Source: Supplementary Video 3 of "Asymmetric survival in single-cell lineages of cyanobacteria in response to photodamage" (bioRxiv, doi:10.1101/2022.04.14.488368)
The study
The authors grow the cyanobacterium Synechococcus sp. PCC 7002 in a single layer on an agarose pad under red growth light at 37 °C, give a pulse of UV-A (395 nm) to cause photodamage, and follow single cells and their descendants by time-lapse microscopy.

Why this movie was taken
It shows the intermediate UV-A dose (about 6.9 mW, 2 s), between low and high control doses. Wild type and Δcpc, a mutant lacking phycobilisome rods, are mixed in one field; at the start, wild-type cells are the brighter ones in the phycobilisome channel. Left: brightfield. Middle: chlorophyll fluorescence. Right: phycobilisome fluorescence. Both are native pigment signals, in false colour, each channel scaled to its maximum over the movie. The protocol was imaging every 30 min, for 10 h before the pulse and 22 h after; the pulse is given as frame 19 in the companion high-dose movie. No clock or scale bar is visible in the frames supplied.

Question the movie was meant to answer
After this dose, what happens to the growth, division and fluorescence of individual cells of each strain, and to where the fluorescence lies within them?

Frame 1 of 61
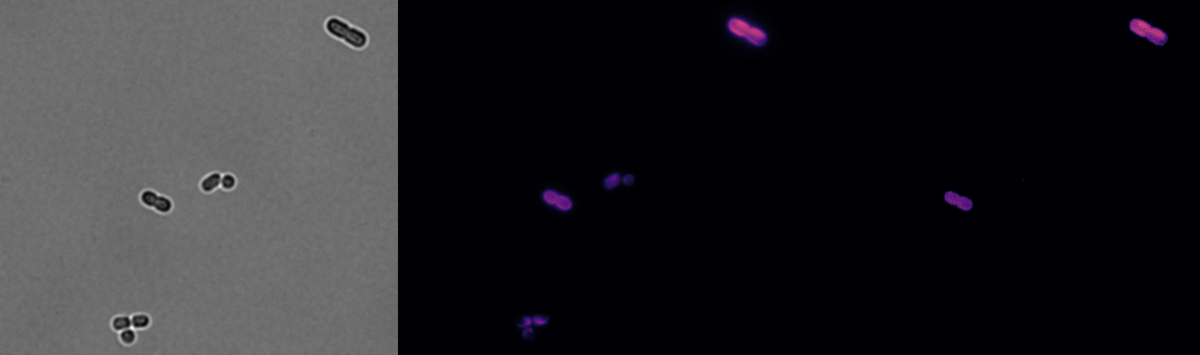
These are single cells of a cyanobacterium that photosynthesises on thylakoid membranes folded inside each cell. Phycobilisomes sit on these membranes, with an allophycocyanin core carrying phycocyanin rods, and pass absorbed orange-red light to the chlorophyll of the photosystems. Native pigment fluorescence therefore reports how much antenna and photosystem each cell holds, where it lies, and partly how well energy is passed on. Δcpc keeps the core but lacks the rods, so it should harvest red growth light less well.

The UV-A pulse is still to come. In other work, UV-A damages the manganese cluster of photosystem II, which cells repair by replacing the D1 protein. The test is whether each lineage can repair and resume growth, and whether losing the rods changes that.

For now the cells look intact. The two larger, constricted cells are wild type by their phycobilisome signal; their waists show division under way, and the signal runs through both halves, as expected for antennae spread over the thylakoids. The two clusters of small cells are probably Δcpc: they have weak chlorophyll fluorescence and almost no phycobilisome signal. Their small size might reflect poorer light capture, but a single frame cannot show growth rate.

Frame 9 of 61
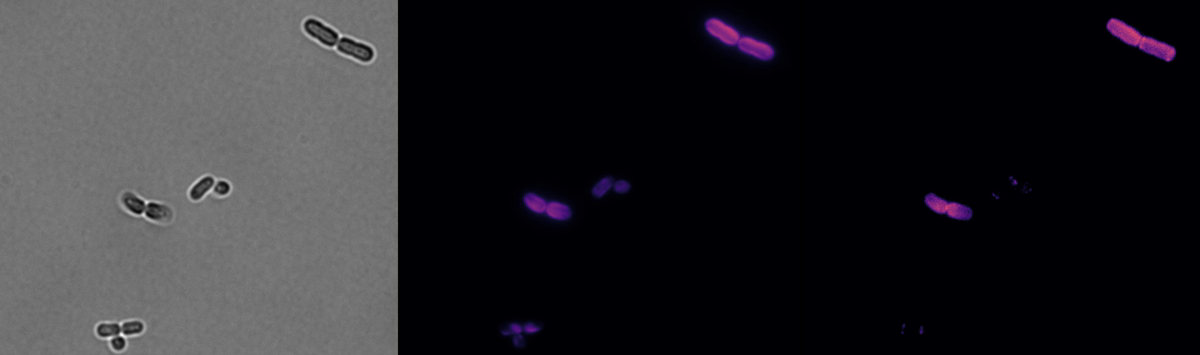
Both strains are growing under red light before the UV-A pulse, and wild type is clearly faster. Over about four hours, the larger wild-type pair lengthens by about three quarters and the smaller by at least half. The Δcpc cells lying on their sides lengthen by about a third without dividing; one in each cluster appears to stand on end, which hides its length. This supports the idea that losing the rods limits light harvesting, though with so few cells it stays tentative.

The larger wild-type cell deepened its constriction early, and its two halves, apparently now separate daughters, elongate together. Chlorophyll and phycobilisome signals stay strong along both, so pigment synthesis roughly keeps pace with growth, and the chlorophyll lies largely along the cell flanks, where thylakoids are expected. The smaller wild-type pair brightens in phycobilisome signal, most near the division site. Its outer ends also turn pale in brightfield, so the pair is probably tilting out of focus rather than relocating antennae.

Faint phycobilisome specks emerge in Δcpc, perhaps from the retained allophycocyanin cores just crossing the display threshold.

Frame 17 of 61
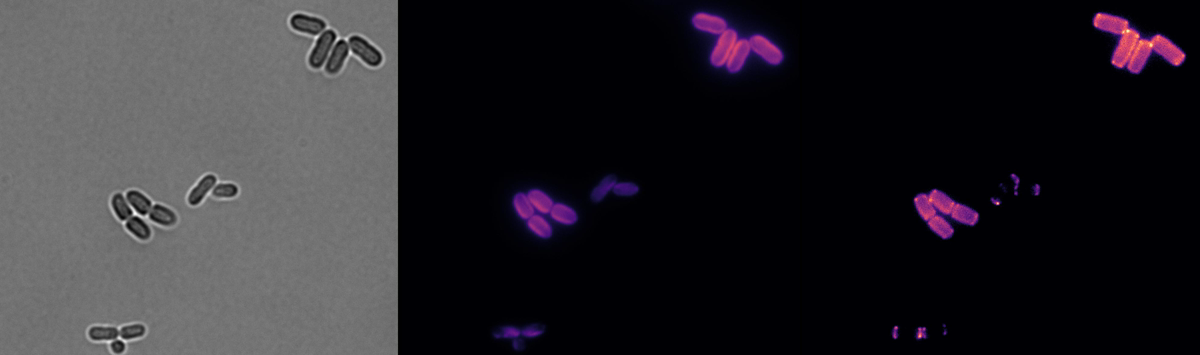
Both wild-type lineages complete another division before the UV-A pulse, each going from two cells to four. The larger pair divides first and forms a chain, which hinges at its division sites until the middle cells lie side by side. This folding probably comes from growth pushing sister cells that remain attached on one side. The smaller pair settles flat and divides later, supporting the earlier tilt explanation.

Wild-type phycobilisome signal rises and is strongest around cell margins, at poles and where cells touch, partly because overlapping or steeply curved membranes add signal there. Chlorophyll rises more modestly.

Δcpc keeps growing too: its side-on cells gain roughly a quarter to a third in area over the four hours, still without dividing and with weak chlorophyll, and one cell that stood on end tips over to lie flat. Their phycobilisome specks brighten into lasting foci, mostly at the cell ends, so they are not flicker. They may be clustered rodless cores or cores poorly coupled to the photosystems. This patchiness precedes the pulse, so it cannot later be taken as UV-A damage.

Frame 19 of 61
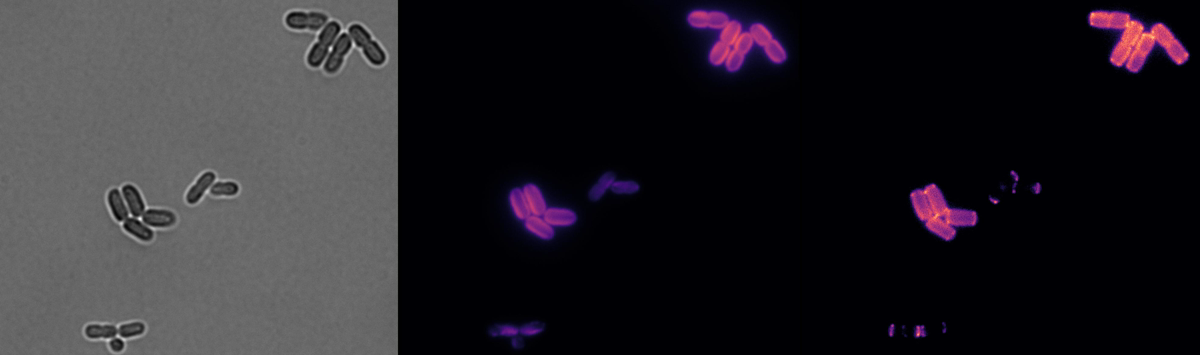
The larger wild-type lineage is entering another round of division, about an hour's growth after the last note. All four sisters develop mid-cell waists almost together, which fits their recent shared ancestry and similar growth rates. Underneath, an FtsZ ring is probably directing inward wall growth. Their chlorophyll signal narrows at each waist as the thylakoids are partitioned, while phycobilisome signal still runs into both halves. The smaller wild-type lineage lengthens without clear waists, and its growth swings two sisters nearly parallel.

Δcpc is nearing division as well. Its clusters gain about 7% in area in the hour, and three of the four side-on cells now have shallow waists, the longest with a faint phycobilisome focus near mid-cell. That focus hints that future poles might gain foci at the division site.

The pulse is expected at about this frame, though whether before or after this image is unclear. Neither strain shows abrupt pigment loss or redistribution, making this a useful reference for later damage: wild type is mid-cycle and strongly pigmented, Δcpc slower, entering division and already patchy.

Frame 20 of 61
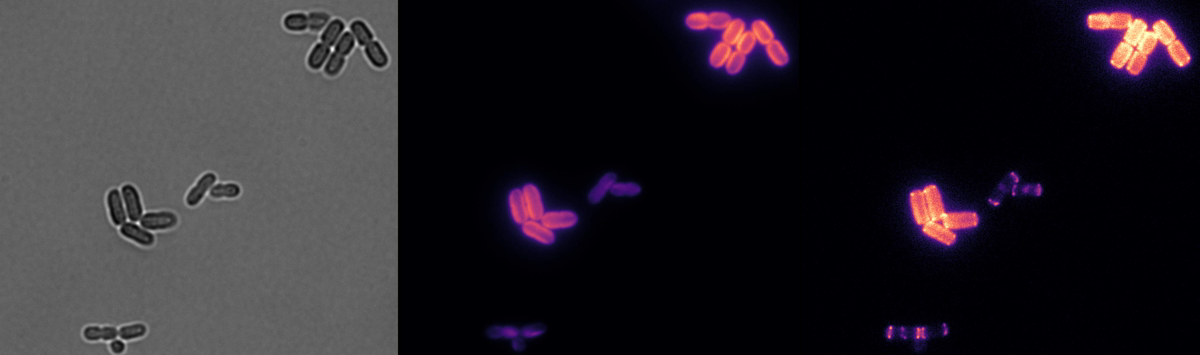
Both strains now appear to have received the UV-A pulse, and the energy their antennae absorb is perhaps being trapped less well. Wild-type phycobilisome signal jumps by roughly 40% along every cell within one interval, far faster than its earlier rise and too abrupt for new antenna synthesis alone. Wild-type chlorophyll signal rises by roughly a quarter. Damaged or closed photosystem II centres, or phycobilisomes uncoupled from them, would return more energy as fluorescence.

The phycobilisome jump is not by itself a sign of harm. In the companion low-dose movie, where both strains go on growing, phycobilisome signal also jumps by about 30% at this frame, with a haze around the cells, while chlorophyll does not rise. So part of it is a shared response to the light or an optical effect of the pulse, and the chlorophyll rise is the better hint of damage here.

In Δcpc, a faint signal appears through the cell bodies between the foci, perhaps from allophycocyanin cores passing on less energy, though the low dose gives a weaker version of it too.

The cells keep their outlines and pigment, and the larger wild-type lineage deepens its waists, so division already under way is not immediately stopped. The frame 19 image therefore probably preceded the pulse.

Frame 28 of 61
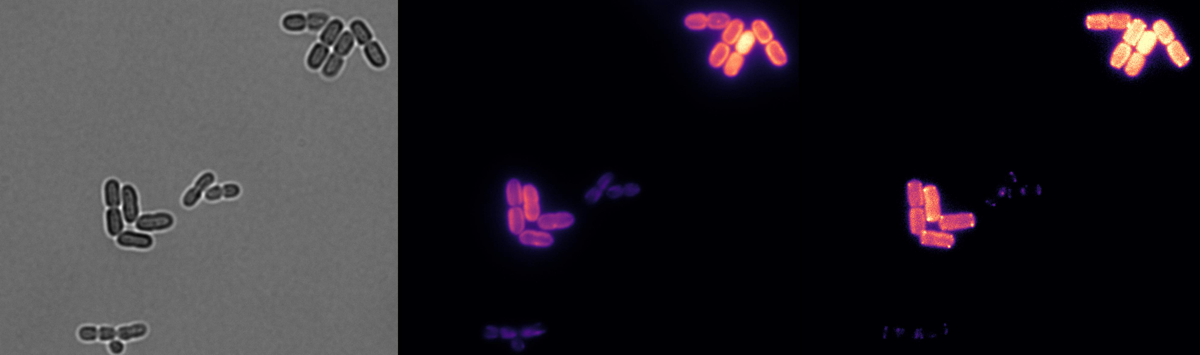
The dose leaves most wild-type cells alive-looking but arrested, while one recovers. Over about four hours, one cell of the smaller lineage lengthens by roughly half, fastest late on, and divides, while its sisters barely elongate. Its phycobilisome signal falls below theirs, perhaps because its antennae again feed working photosystem II and growth dilutes the pigment. Sisters of similar history thus diverge, probably through differences in damage or D1 repair. The larger lineage finishes its waists without growth, so septation can outlast elongation. One of its cells brightens progressively in both channels, suggesting worsening energy trapping.

Δcpc is slowed but not stopped. Its clusters gain under a tenth in area over these four hours, against a quarter to a third per cell before the pulse and about 60% over a similar interval in the companion low-dose movie. Even so, two of the four side-on cells finish dividing and a third is deeply constricted. Their diffuse phycobilisome signal fades over about two hours, and their foci dim.

The haze around the cells fades, but wild-type phycobilisome signal stays about 30% above its level before the pulse, only a little more than after the low dose. Sustained brightening of single cells is therefore the clearer mark of damage.

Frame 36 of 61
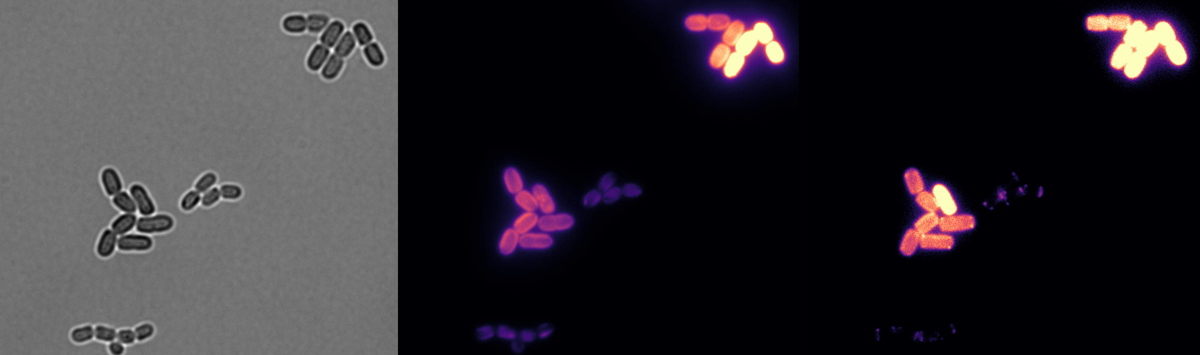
Recovery and decline now separate sharply within one wild-type lineage. The two recovered daughters lengthen and both divide late, within about an hour of each other, giving four cells. Their phycobilisome signal holds up and approaches that of their non-growing sisters, so antenna synthesis probably keeps pace and the dilution I proposed is not continuing.

The arrested sister beside them brightens in both channels for over two hours. Within one half-hour interval its chlorophyll signal then collapses and the cell shortens by nearly a fifth, while its phycobilisome signal stays saturated. Sudden shrinkage suggests that the envelope leaks and turgor is lost, although the cell does not burst open or release its phycobilisomes. The other two sisters stay arrested with lasting polar spots.

In the larger lineage, growth remains stalled and more cells brighten strongly in both channels at different times. One pair, saturated in both, also loses about a fifth of its area in the last interval, so this dysfunction appears progressive and cell-specific.

Δcpc cells grow by about 12–16% over the four hours. The remaining two side-on cells divide, so all four have now divided since the pulse. A broad phycobilisome focus sits at the long cell's division site, and none shows whole-cell brightening, perhaps because rodless antennae absorb less.

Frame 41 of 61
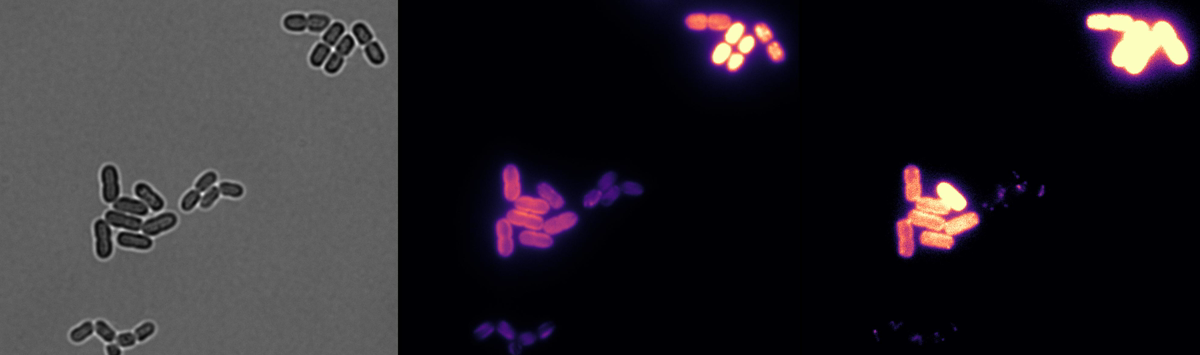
The recovered wild-type cells are now in a second growth cycle. All four lengthen by roughly a third or more over about 2.5 hours, and the upper and lower ones begin to show mid-cell waists at the end. Their phycobilisome signal stays distributed through the cells and chlorophyll rises slightly, so pigment synthesis keeps up with growth. Their two unbrightened arrested sisters still do not elongate, and one gains some phycobilisome signal, perhaps early decline.

The stalled lineage supports a decline sequence. Its already shrunken outer pair stays very bright in chlorophyll, then dims within about an hour to bright mid-cell remnants, while phycobilisome signal remains saturated. Four neighbours stay bright in both channels but now contract, one pair by about a fifth within roughly 1.5 hours and the other more gradually, so shrinkage can precede visible chlorophyll loss. Leakage and loss of turgor, followed by photosystems disorganising, would fit. The remaining pair brightens mainly in phycobilisome signal and keeps its size, so timing varies between cells.

Δcpc cells keep their foci and weak chlorophyll and grow by a further 7–10%, which probably buckles one chain.

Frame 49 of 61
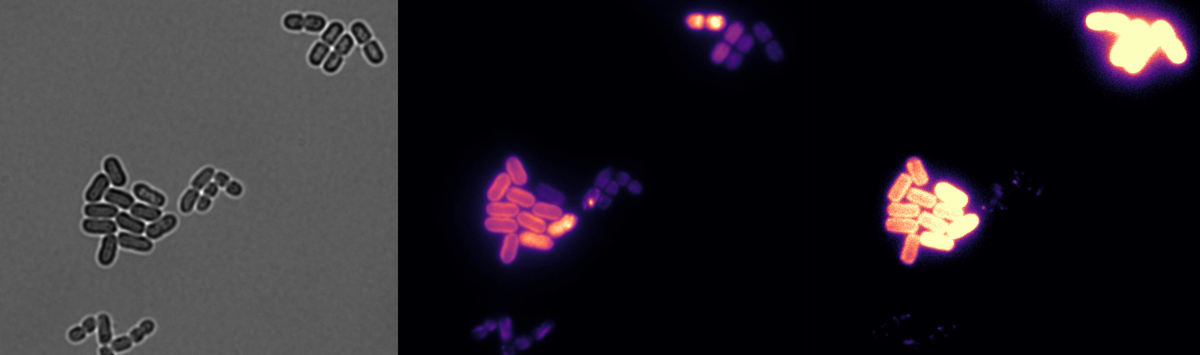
Every arrested wild-type cell is now somewhere on the same path of decline: phycobilisome signal rises, chlorophyll brightens, the cell shrinks and chlorophyll fades. In the stalled lineage, six cells lose most of their chlorophyll signal over about four hours. Their remaining pair, previously bright mainly in phycobilisome signal, brightens in chlorophyll for some two hours, then contracts by nearly a fifth as the signal falls to mid-cell remnants. Saturated phycobilisome signal inside shrunken but unbroken outlines fits a leaky envelope that still holds large antenna complexes while photosystems disassemble or bleach. The two late arrested sisters follow: one flares in chlorophyll, shortens and fades unevenly, while the other only begins to brighten, so the delay differs even between sisters.

The four recovered cells all divide within about 1.5 hours and their eight daughters elongate with orderly pigment, suggesting that repair was stable and inherited.

Δcpc cells divide again in both clusters, slowly but without the flare: three daughters of the first post-pulse divisions have split. Near one end of another Δcpc cell a lasting chlorophyll spot forms within about an hour, while chlorophyll along that cell also brightens. No matching phycobilisome spot appears, perhaps marking local photosystem or thylakoid disorder.

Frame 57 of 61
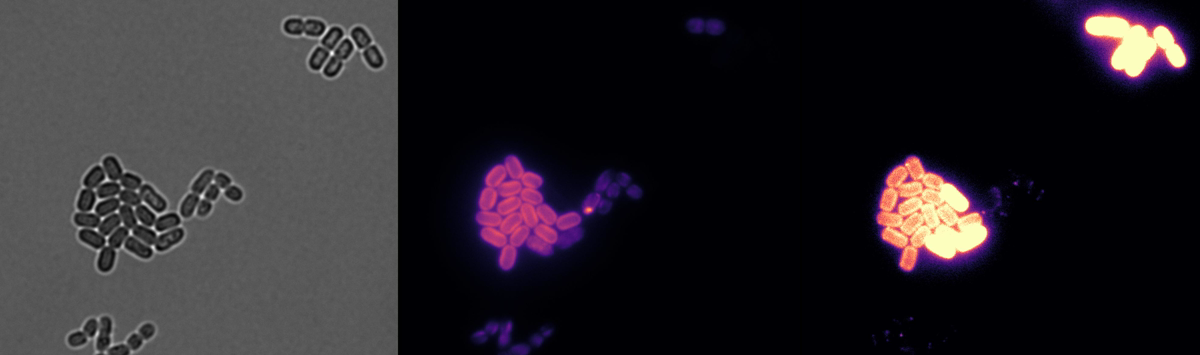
The recovered wild-type lineage completes another division round while its arrested relatives reach the end of their decline. Its eight cells form waists and divide within about two hours, giving roughly sixteen that elongate again and push the arrested sisters aside. Phycobilisome signal outlines their margins, where thylakoids should lie, and chlorophyll dims only slightly, so antenna and photosystem production still broadly match growth.

The last arrested sister flares in chlorophyll for about an hour and a half, then shortens and loses most of that signal within about an hour. The stalled lineage's chlorophyll drains more slowly until only the last pair to flare is faintly visible. Phycobilisome signal stays saturated inside the shrunken outlines, strengthening the case for antennae outlasting photosystems. Its glow contracts slightly in the stalled lineage although the cells' size is now nearly steady, perhaps because these detached antennae are beginning to degrade or bleach.

Δcpc cells grow by only about a tenth over the four hours, and one more divides. They keep their foci, weak chlorophyll and the terminal chlorophyll spot. They retain chlorophyll without the wild-type flare, so slow growth has not led to the same collapse.

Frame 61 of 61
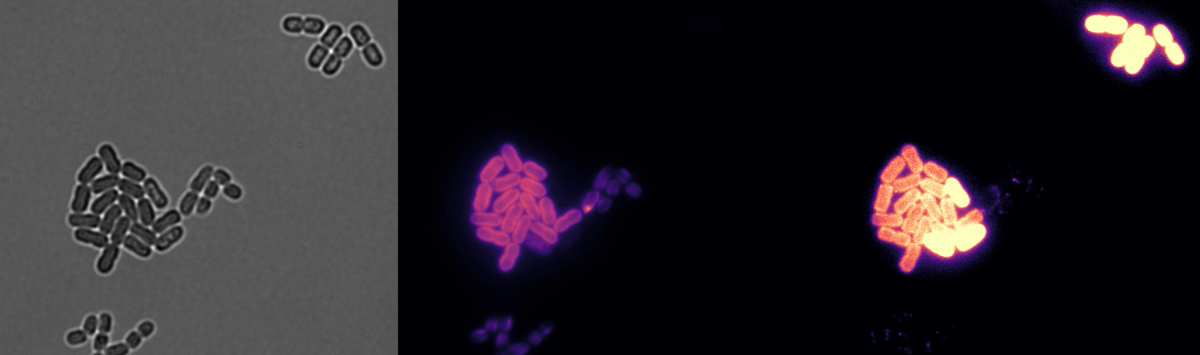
The recovered wild-type lineage keeps growing to the end. Its roughly sixteen cells lengthen over about two hours, and a few outer ones begin to show shallow waists. Crowded inner cells swing and wedge together as growth pushes on neighbours. Their phycobilisome signal stays steady and concentrated at the margins while chlorophyll dims slightly, so repair looks durable, though photosystem content per cell may be drifting down.

In the arrested relatives, decline shows no reversal. The stalled lineage's last chlorophyll fades almost to nothing inside the shrunken outlines. Its phycobilisome glow contracts a little further, as does that of one arrested sister, supporting slow loss or bleaching of detached antennae beneath the saturated display.

Δcpc cells grow little in this interval, but one more completes a division, and they keep their foci, weak chlorophyll and terminal spot. Of the eight wild-type cells present around the pulse, only one founded a growing lineage, whereas all four side-on Δcpc cells divided and several of their daughters divided again. Rodless cells may be overexcited less, but they are not immune: in the companion high-dose movie Δcpc stops growing and late on also fills with phycobilisome signal and loses its chlorophyll. The sample is small.

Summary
*Synechococcus* captures red light with phycobilisomes that feed photosystems on its thylakoids, so native fluorescence reports antenna, photosystems and the coupling between them. From 0 to 9 h, each wild-type pair becomes four pigmented cells, while Δcpc cells roughly double in size without dividing and gather phycobilisome foci. Around 9–9.5 h, wild-type phycobilisome signal jumps, marking the UV-A pulse; part of this jump also follows a harmless low dose, so it is not specific to damage. By 13.5 h, the larger wild-type lineage has finished its constrictions without elongating, and one cell of the smaller lineage has divided. That cell founds eight cells by 24 h and about sixteen by 28 h, still elongating at 30 h, so it probably repaired photosystem II. Its seven relatives at the pulse stall. At different times, they or their daughters brighten in phycobilisome signal, flare in chlorophyll, shrink abruptly by about a fifth in area and lose most chlorophyll signal. This fits antennae uncoupling and a leaky envelope, with photosystems failing before antennae. Δcpc slows after the pulse but keeps growing, and all four side-on cells divide without that whole-cell flare.

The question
The movie answers this largely, for few cells. After this dose, wild-type fate splits: one of eight cells resumes repeated division with pigment spread along its cell margins (frames 28, 49, 61). The others stop elongating; phycobilisome signal fills and saturates the cells, while chlorophyll brightens, shrinks to remnants in some and fades as the cells contract (frames 28–61). Δcpc is slowed rather than arrested: it gains only about 12–14% in area in the 4.5 h after frame 19, against about 60% in the low-dose movie, yet goes from five cells to about fourteen. Its foci are already present at frame 19 and its weak chlorophyll persists. The low-dose comparison is one colony per strain, and unexposed cells are not shown. Saturation hides phycobilisome amounts and position in arrested cells. Fluorescence alone cannot prove uncoupling or death.

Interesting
First, the strains and even sisters differ in fate. All four side-on Δcpc cells divided after the pulse, but only one of eight wild-type cells did so repeatedly, and its three close relatives declined. Lower antenna load may reduce damage or later overexcitation, and chance differences in damage or repair may separate sisters. Confidence is moderate for the strain difference at this dose, since Δcpc fails at the high dose. Pulsing many cells of known age and pigment content would test it.

Second, arrested wild-type cells flare in chlorophyll and shrink suddenly before or as they lose it, with delays differing by hours even between sisters. This could be a threshold failure in which accumulated damage ends in membrane leakage and lost turgor. I am confident of the sequence, less so of its cause. A membrane-permeability dye would test leakage, single-cell emission spectra would separate uncoupling from bleed-through, and blocking D1 synthesis should shorten the delay if failed repair drives it.

Third, one Δcpc cell gains a lasting chlorophyll spot near one end from about 20.5 h, without a matching phycobilisome spot; the authors' caption calls it a 'photoendosome'. It could be disordered thylakoid or locally gathered photosystems. The spot is clear but seen once; unexposed Δcpc controls and electron tomography could show whether UV-A causes it.

